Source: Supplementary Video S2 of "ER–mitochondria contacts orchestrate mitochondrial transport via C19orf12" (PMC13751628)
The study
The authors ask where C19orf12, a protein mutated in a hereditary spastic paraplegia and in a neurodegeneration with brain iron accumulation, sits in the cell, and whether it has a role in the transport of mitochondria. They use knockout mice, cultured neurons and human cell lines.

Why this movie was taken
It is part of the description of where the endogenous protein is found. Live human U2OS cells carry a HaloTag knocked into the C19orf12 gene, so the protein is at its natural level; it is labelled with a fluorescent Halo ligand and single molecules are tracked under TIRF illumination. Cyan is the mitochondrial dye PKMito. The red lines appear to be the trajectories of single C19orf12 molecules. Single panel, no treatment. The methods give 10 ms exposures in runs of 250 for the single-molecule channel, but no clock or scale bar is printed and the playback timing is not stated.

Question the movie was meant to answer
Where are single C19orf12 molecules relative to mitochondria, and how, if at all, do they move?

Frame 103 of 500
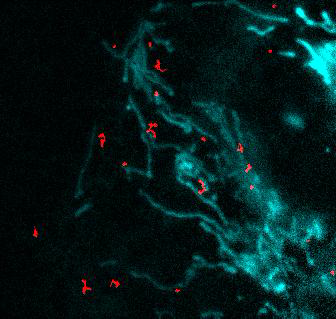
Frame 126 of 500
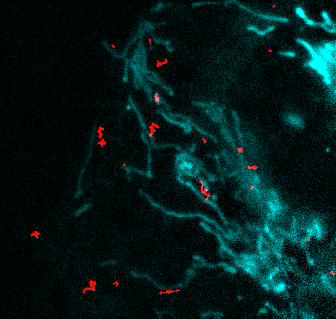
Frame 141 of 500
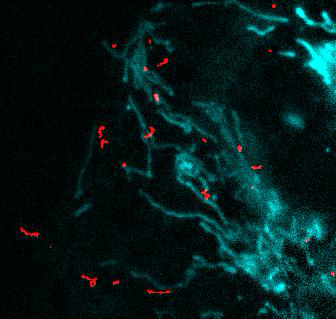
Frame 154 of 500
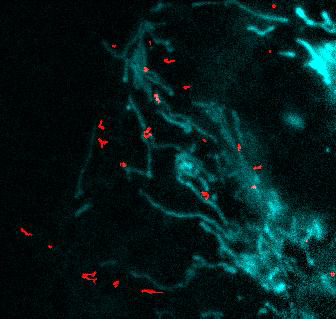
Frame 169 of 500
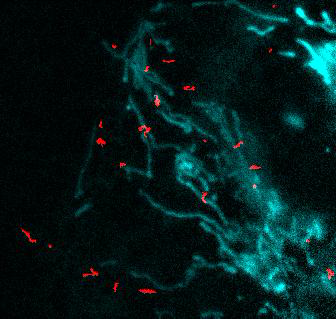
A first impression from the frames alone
Halting but persistent outward advance that leaves the mitochondrion and hops sideways to a parallel line. Seen: an elongated path grows toward the margin by 115-154, stalls at about 169-190, shifts to a nearly parallel line by 205-225 and extends again by 243-247, with little backward movement and without following the tubule's bend. Background notes report little Sec61β beneath part of it. Inference: a free membrane protein should reverse more often. A very thin ER strand, a moving ER tubule, a small vesicle or intermittent motor attachment could give bursts, stalls and a change of line. A second molecule appears very near at about 205-243, so a swap of identity is the main weakness.

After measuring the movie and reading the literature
One molecule's outward run fits chance diffusion
One of 32 tracked C19orf12 molecules travels outward in unequal bursts and shifts to a parallel line, but a run this one-way turns up by chance in roughly one to four of ten such sets, and the surface it moves on could not be identified.

The ER match that would explain this track was tested and came out null, and its persistence does not survive correction for the number of tracks. What follows is therefore mostly a description.

The first reader picked one red trail below a wavy mitochondrion. I decoded the molecule's position from when trail pixels light up and go dark; the trail holds about 28 frames. The path is real. From frame 97 to 240 the molecule goes 49 px toward the margin: an advance to about frame 153, a stall with a 7-px return, a sideways step, and a second advance. Red after frame 240 is only the trail draining. The nearby second molecule is a separate trail from its first frame, so the drawn track does not swap identity.

Is it more persistent than diffusion? Of 32 long tracks in this one cell it ranks first for 15-frame velocity correlation and for displacement relative to step size. But it was chosen because it looked that way. Single-track p values run from about 0.003 (0/60 in one simulation) to 0.08; corrected for 32 tracks they are 0.10 to 0.43, and with 10-frame blocks another track is more extreme. The decoder recovers simulated drift, but the ranges overlap, so one track can neither prove nor exclude a push.

What does it run on? The other movie shows the same cell and tracks over Sec61β. Faint strands lie near the stall and the final run, and a vertical one near the step. I first took the step for a turn at an ER branch. Against shifted copies, however, the track lies on no more Sec61β than its surroundings: 24th percentile overall, 55th for the left part, 73rd for the final run (6-px shifts). Across all tracks 22 of 32 favour Sec61β (p=0.012), so ER is a reasonable general surface, but for this track it is inference. The first 30 px have no ridge. Both movies use a frozen reference image, so a tubule that moved afterwards would be unseen.

A motor or vesicle is less likely: with an assumed 110-nm pixel and 10-ms frames, the net rate is near 4 µm/s and the fastest stretch near 10 µm/s. No scale bar or clock confirms this.

The paper already says C19orf12 molecules diffuse along ER tubules. All supplement text and Fig. S5 were checked; Fig. 4d was not available. The nearest outside result is VAPB tracking (PMC10830423). I score this as an ordinary, slightly extreme track of unproven cause.

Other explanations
1. A tubule that moved or grew after the ER snapshot, or a Sec61β-poor strand (20%). For: no ridge under the first 30 px, and the lowest Sec61β percentile of the 32 (5th at +-15 px). Against: nothing direct; untestable with a frozen image.
2. Motor-driven transport or vesicle (7%). For: the paper links C19orf12 to Kif5b; the ER test was null. Against: at an ASSUMED 110 nm/px and 10 ms/frame, net about 3.7 µm/s and fastest 20 frames (0.95 px/frame) about 10 µm/s, well above kinesin-1 (about 1 µm/s, established knowledge). No scale bar or clock; if frames are slower this falls. Three other tracks reach similar 20-frame speeds (67, 4, 2: 1.10, 1.01, 0.91 px/frame).
3. Active ER flow (4%). For: runs between nodes are known for luminal particles. Against: membrane protein, and persistence is not significant after correction.
4. Swap or linking error (4%). For: raw spots not shown. Against: separate drawn components.

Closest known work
PMC13751628 (opened, passages): same data; states diffusion along ER tubules; this track's bursts and step are not discussed.
PMC10830423 (opened, passages): nearest outside paper. Single VAPB molecules at about 95 Hz diffuse freely in ER tubules and slow at mitochondrial contacts. Same kind of protein and recording; differs in protein and in reporting confinement, not persistent runs.
PMC9421586 (opened, passages): ER luminal particle tracks split into nodes and fast links; similar stall-and-run geometry, different compartment.
PMC11643642 (opened, passages): model of ER luminal flow; lumen, not membrane.
PMC4470416 (abstract only): C19orf12 in ER, MAM and mitochondria; no single molecules.
Left as new: only an unexplained run over a Sec61β-poor gap in 1 track.

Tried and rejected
ER-strand match for this track: not better than shifted copies; my first reading, that the sideways step follows a visible ER branch, is withdrawn as a result and kept only as inference. Path shared with the second molecule: mask overlap no greater than for shifted copies (0.39). Identity swap: rejected for the drawn track. Splice at frame 250: no jump. Codec origin of the faint ridges: they lie close to 8-px block edges; image-wide 8-px row pattern is about 1 grey level, so unlikely, not excluded. Positive control: simulated drift of 0.34 px/frame gives median vac15 0.50 and backward travel 0.05, but its 5-95% range (0.01-0.76) overlaps diffusion, so one track has little power. The ER shift test has some positive control: 22 of 32 tracks score above half.

